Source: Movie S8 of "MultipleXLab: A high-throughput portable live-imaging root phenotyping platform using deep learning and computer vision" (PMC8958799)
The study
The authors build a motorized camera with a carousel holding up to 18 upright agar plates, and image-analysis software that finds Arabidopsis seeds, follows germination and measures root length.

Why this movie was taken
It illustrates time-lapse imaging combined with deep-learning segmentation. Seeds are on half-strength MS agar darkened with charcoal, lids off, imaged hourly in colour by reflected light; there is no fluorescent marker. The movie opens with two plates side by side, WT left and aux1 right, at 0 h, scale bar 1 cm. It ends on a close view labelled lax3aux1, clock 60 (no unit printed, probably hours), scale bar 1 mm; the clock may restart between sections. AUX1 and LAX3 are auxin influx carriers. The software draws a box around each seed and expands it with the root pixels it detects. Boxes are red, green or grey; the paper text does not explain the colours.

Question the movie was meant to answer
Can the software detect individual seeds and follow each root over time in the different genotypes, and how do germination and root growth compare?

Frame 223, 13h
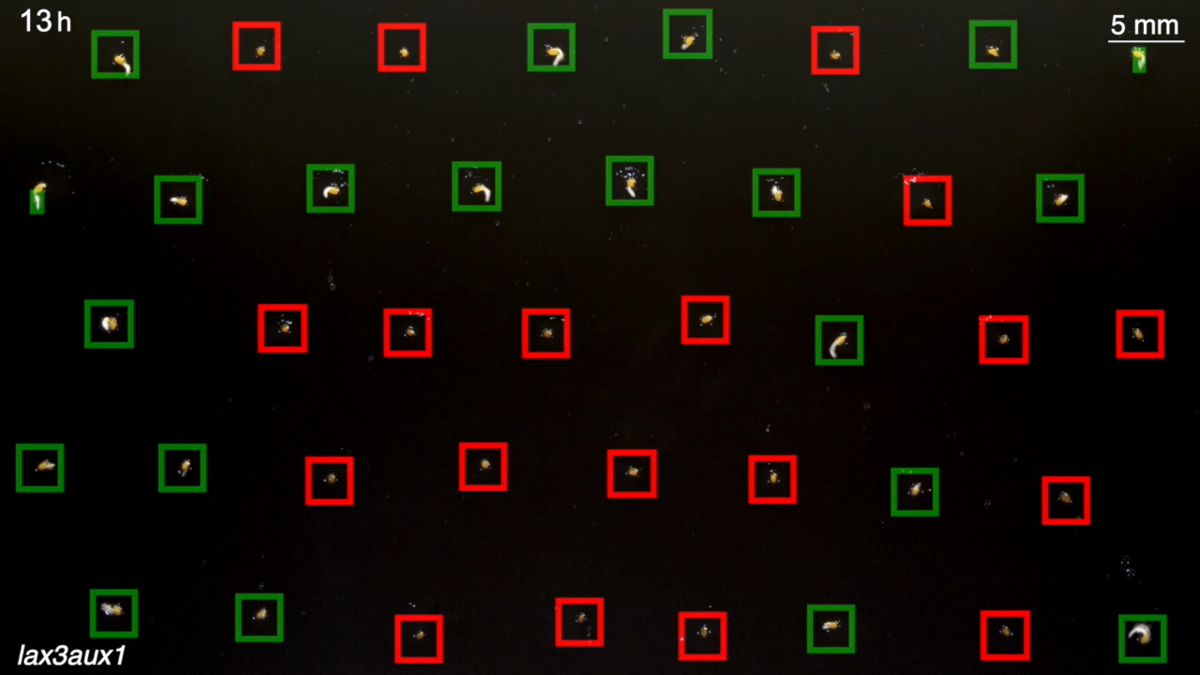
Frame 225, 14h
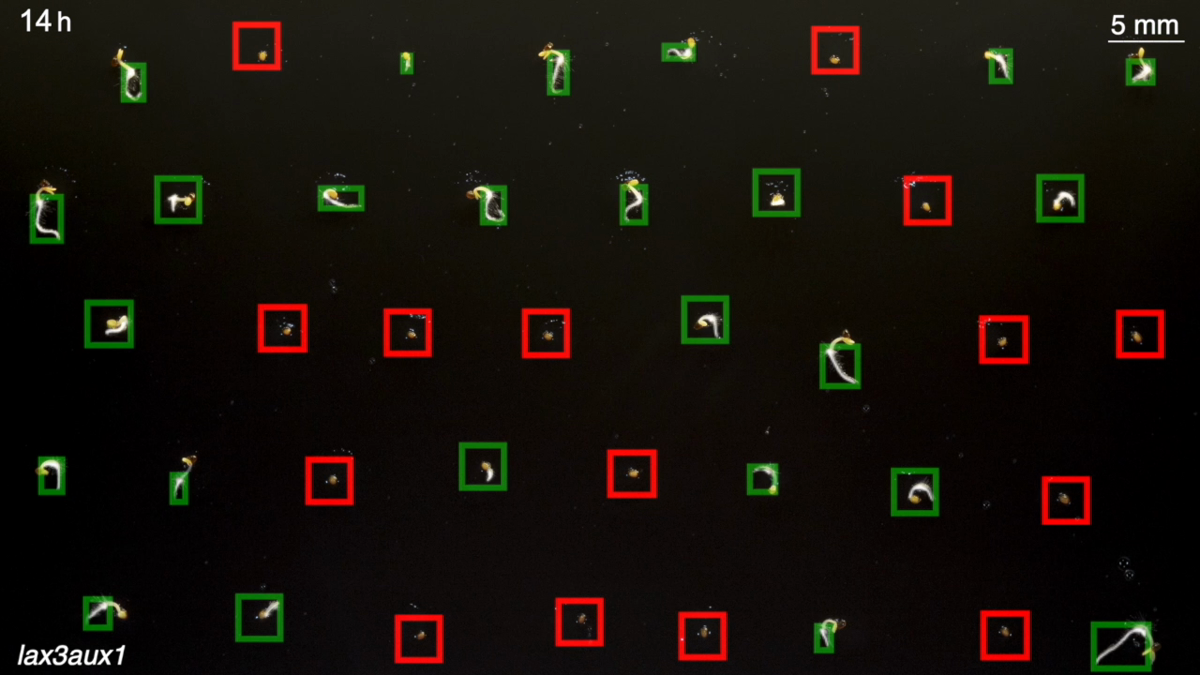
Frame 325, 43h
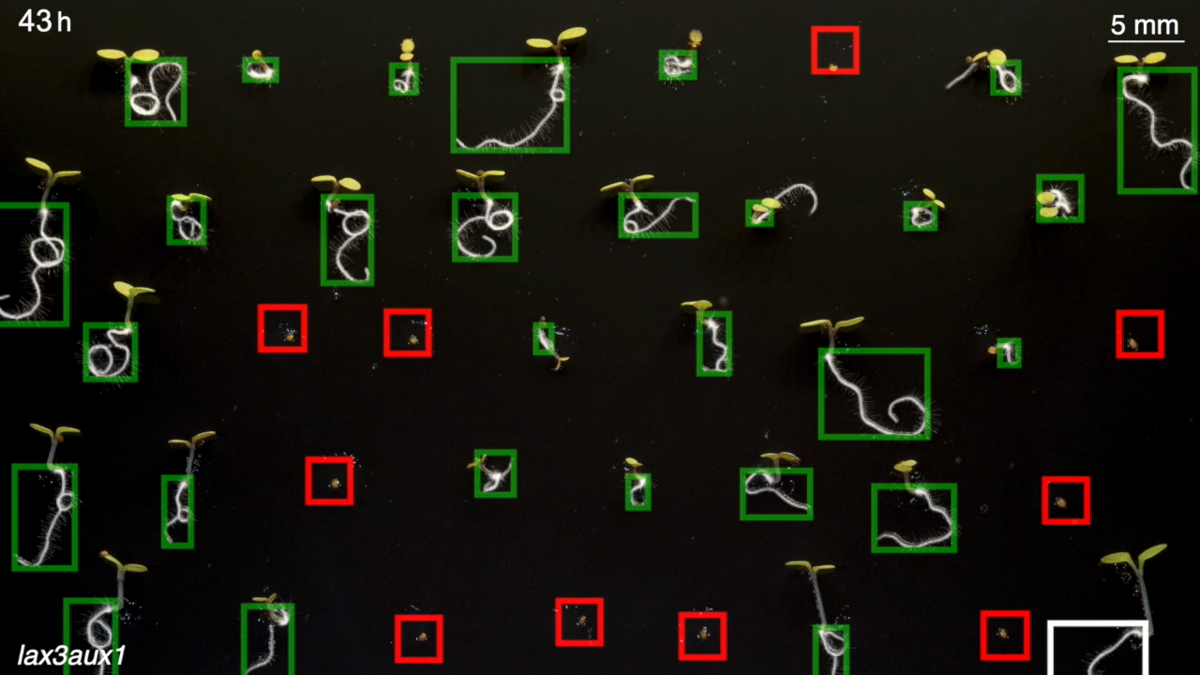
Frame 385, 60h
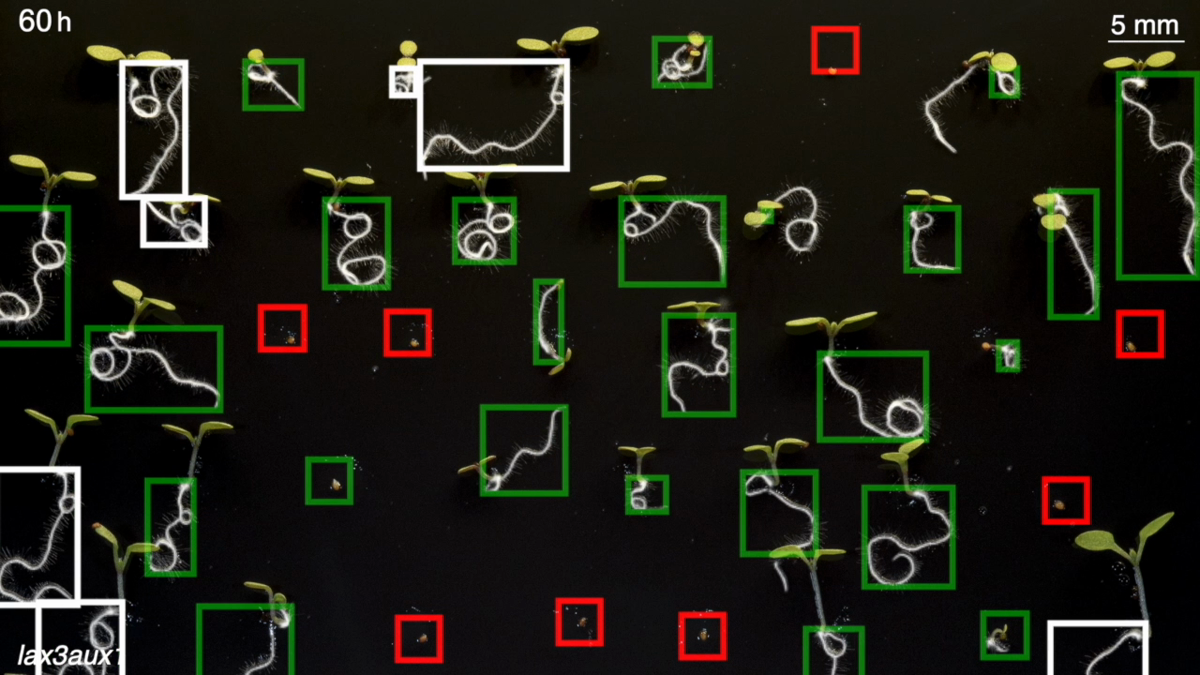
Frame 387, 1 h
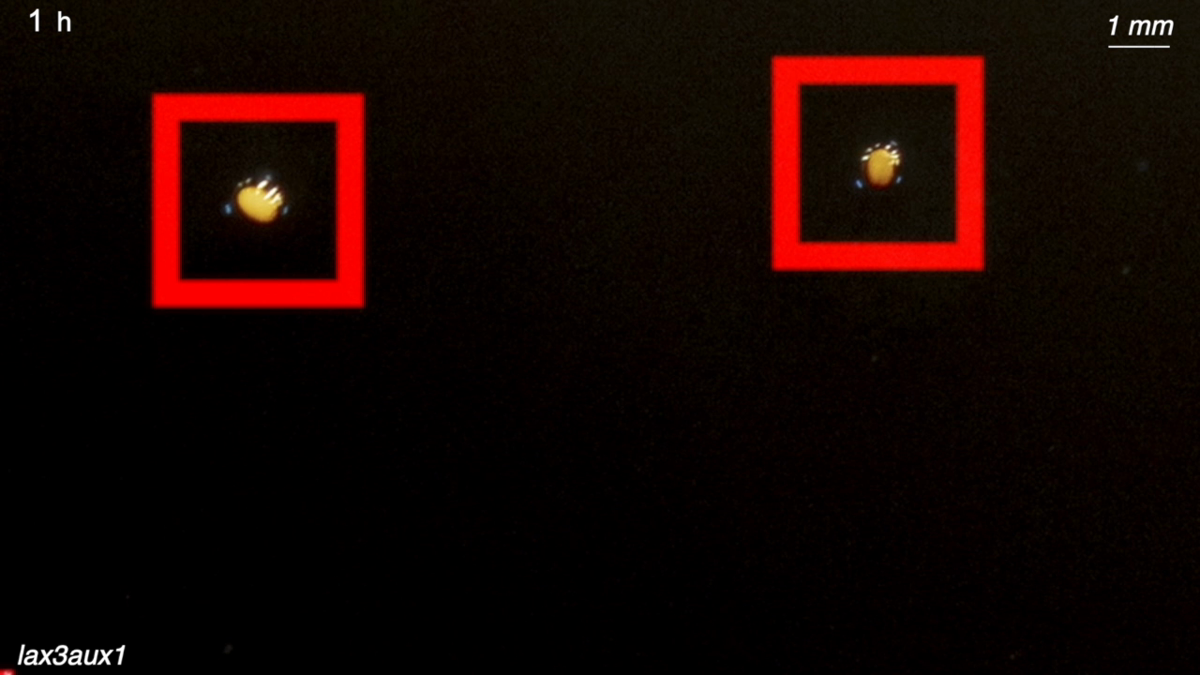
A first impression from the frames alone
Many double-mutant roots make one small closed loop near the hypocotyl, then leave it. Seen: several roots close a loop close to the root base, cross or follow their own older tissue, then leave on a longer path. Some later make a second, larger loop. The first close-view root does the same: it closes its loop by 31 and exits upward by 32. Random wandering should give loops at any position. Inference: a strong early curvature is followed by a change of state. Crossing the older root may lift or deflect the tip, or the elongation zone may mature and become straighter. The notes describe individual coils but not this shared sequence.

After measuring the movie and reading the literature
About half of mutant roots loop early
On one plate labelled lax3aux1, 16 of about 30 seedling roots closed a small ring, usually beginning within about 2 mm of the root base, and later left it; the cause, and whether the roots really change to a straighter way of growing, was not established.

Two tests the claim needs were not run, and no calls remain: curvature against distance from the base in every root, and exit rate at self-crossings against elsewhere. A change of state is therefore untested.

What is seen is clear. On one plate labelled lax3aux1, 16 of about 30 rooted seedlings closed a ring. In 14 of 16 it begins within 2.1 mm of the collet, and in 14 of 16 it closes by 6.3 mm of growth; the median ring is 1.2 mm wide. All 16 later leave. No rings are seen in the final view of the WT and aux1 plates in the same movie, but that view is coarser, a 1.2 mm ring spanning only about 7 pixels, so the smallest rings could be missed, and there is one plate of each.

It is not one loop for every root. Four of 16 coil again, two begin their first ring further down, two other roots coil only late, and several never close an early ring.

The interpretation is partly supported. Nine roots traced after exit have lower curvature than the 16 rings (0.54 against 1.73 rad/mm), and roots simulated near that lower level close a ring by 6 mm in only 1-27% of runs. But rings are curved by selection and my later traces are sparser. Worse for the claim, roots simulated at a constant high curvature of 1.8 rad/mm loop in 45-61% of runs and begin at 1.8-1.95 mm, much as observed, with no change of state; they predict smaller rings and continued strong curving, which is the main point against them.

Leaving at a crossing is almost forced for a root on a surface. In the one close-up the tip runs inside its own ring, then appears outside it. Of 11 traces that include the exit, 8 turn beyond 400 degrees, consistent with following the older root but not proof. Exits elsewhere are gradual, and about half point sideways or up, against a simple return of gravity sensing.

Two cautions. Root area more than doubles between clock 13 and 14 h, so many hours are probably missing. Genotype labels may be unreliable: the double mutant is absent from Table 3 and Fig. 10, Fig. 5B shows curls on plates labelled lax3, and the aux1 plate is straight, although AUX1 is the member tied to root gravitropism.

The source paper already states that these mutants curl over themselves. What is left is a small positional detail from one plate.

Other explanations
1. Geometry and selection alone: a root on a surface that has closed a ring must cross or follow itself to get out, and first crossings are early by definition. For: a check. Against: lower post-exit curvature in 9 of 9 traced roots (biased). 0.4.
2. Self-contact guides, lifts or deflects the tip. For: inside-ring tracking in 1 close-up and a sudden appearance in that same root. Against: gradual exits in R1-4, R2-3, R4-1; 8 of 11 exit traces turn beyond 400 deg, so contact does not end turning at once. Exit rate at crossings against elsewhere not measured. 0.25 as the cause of exit.
3. Gravitropism recovers with age. For: about 8 of 16 exits point down. Against: about 8 of 16 go sideways or up, 4 of 16 coil again, and WT gravitropic bending falls with age (PMC13436564). 0.1.
4. Plate disturbance in the unrecorded gap (223-225). Against: rings form well after it, at different frames. 0.05.
5. Buckling of an early, poorly anchored root: not testable here. 0.15.
6. Tracking-box or display artefact: excluded for the rings, which are visible in the raw pixels. The rivals overlap, so figures do not sum to one.

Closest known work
Nearest: PMC8958799 (the source, opened): the same curling and self-overlap are stated. Left as new: only the counts, ring position and loop-then-leave order on one plate. PMC7288464 (opened, passages): right-handed coils of Arabidopsis roots on horizontal plates, scored as total angle turned; aux1 and pin2 reduce nitrate-deficiency coiling. Same: coiling on agar and AUX1. Differs: horizontal plates, aux1 suppresses coils, no position or exit in the passages read. PMC8912881 (opened, passages): aux1-7 agravitropic on the medium surface; no rings in the passages read. PMC6827439 (opened, passages): aux1 agravitropic. PMC13436564 (opened, passages): WT gravitropic curvature falls with age, about 80 deg in fresh seedlings to below 41 deg at 7 days; an early strongly bending phase, but gravity-directed and in WT. PMC8153425 (abstract only): model of root circumnutation. Older work on coils in aux1/rgr1 is recalled but was not found by a check, so prior description there is untested and quite possible.

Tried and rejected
Arrival-time maps lost overlapped stretches, so rings were traced by hand by one observer, with no repeat trace to measure error. Fixed handedness: not shown (12 to 4, p=0.077). Sudden pop-out as a general exit: rejected, 1 clear case. Time since germination as an axis: rejected, unrecorded gap. Matching the movie plate to a Fig. 5B lax3 plate: no match by eye. Ring position as proof of a base-specific program: rejected by a check. Earlier wording 'loop once' dropped, because 4 of 16 coil again.

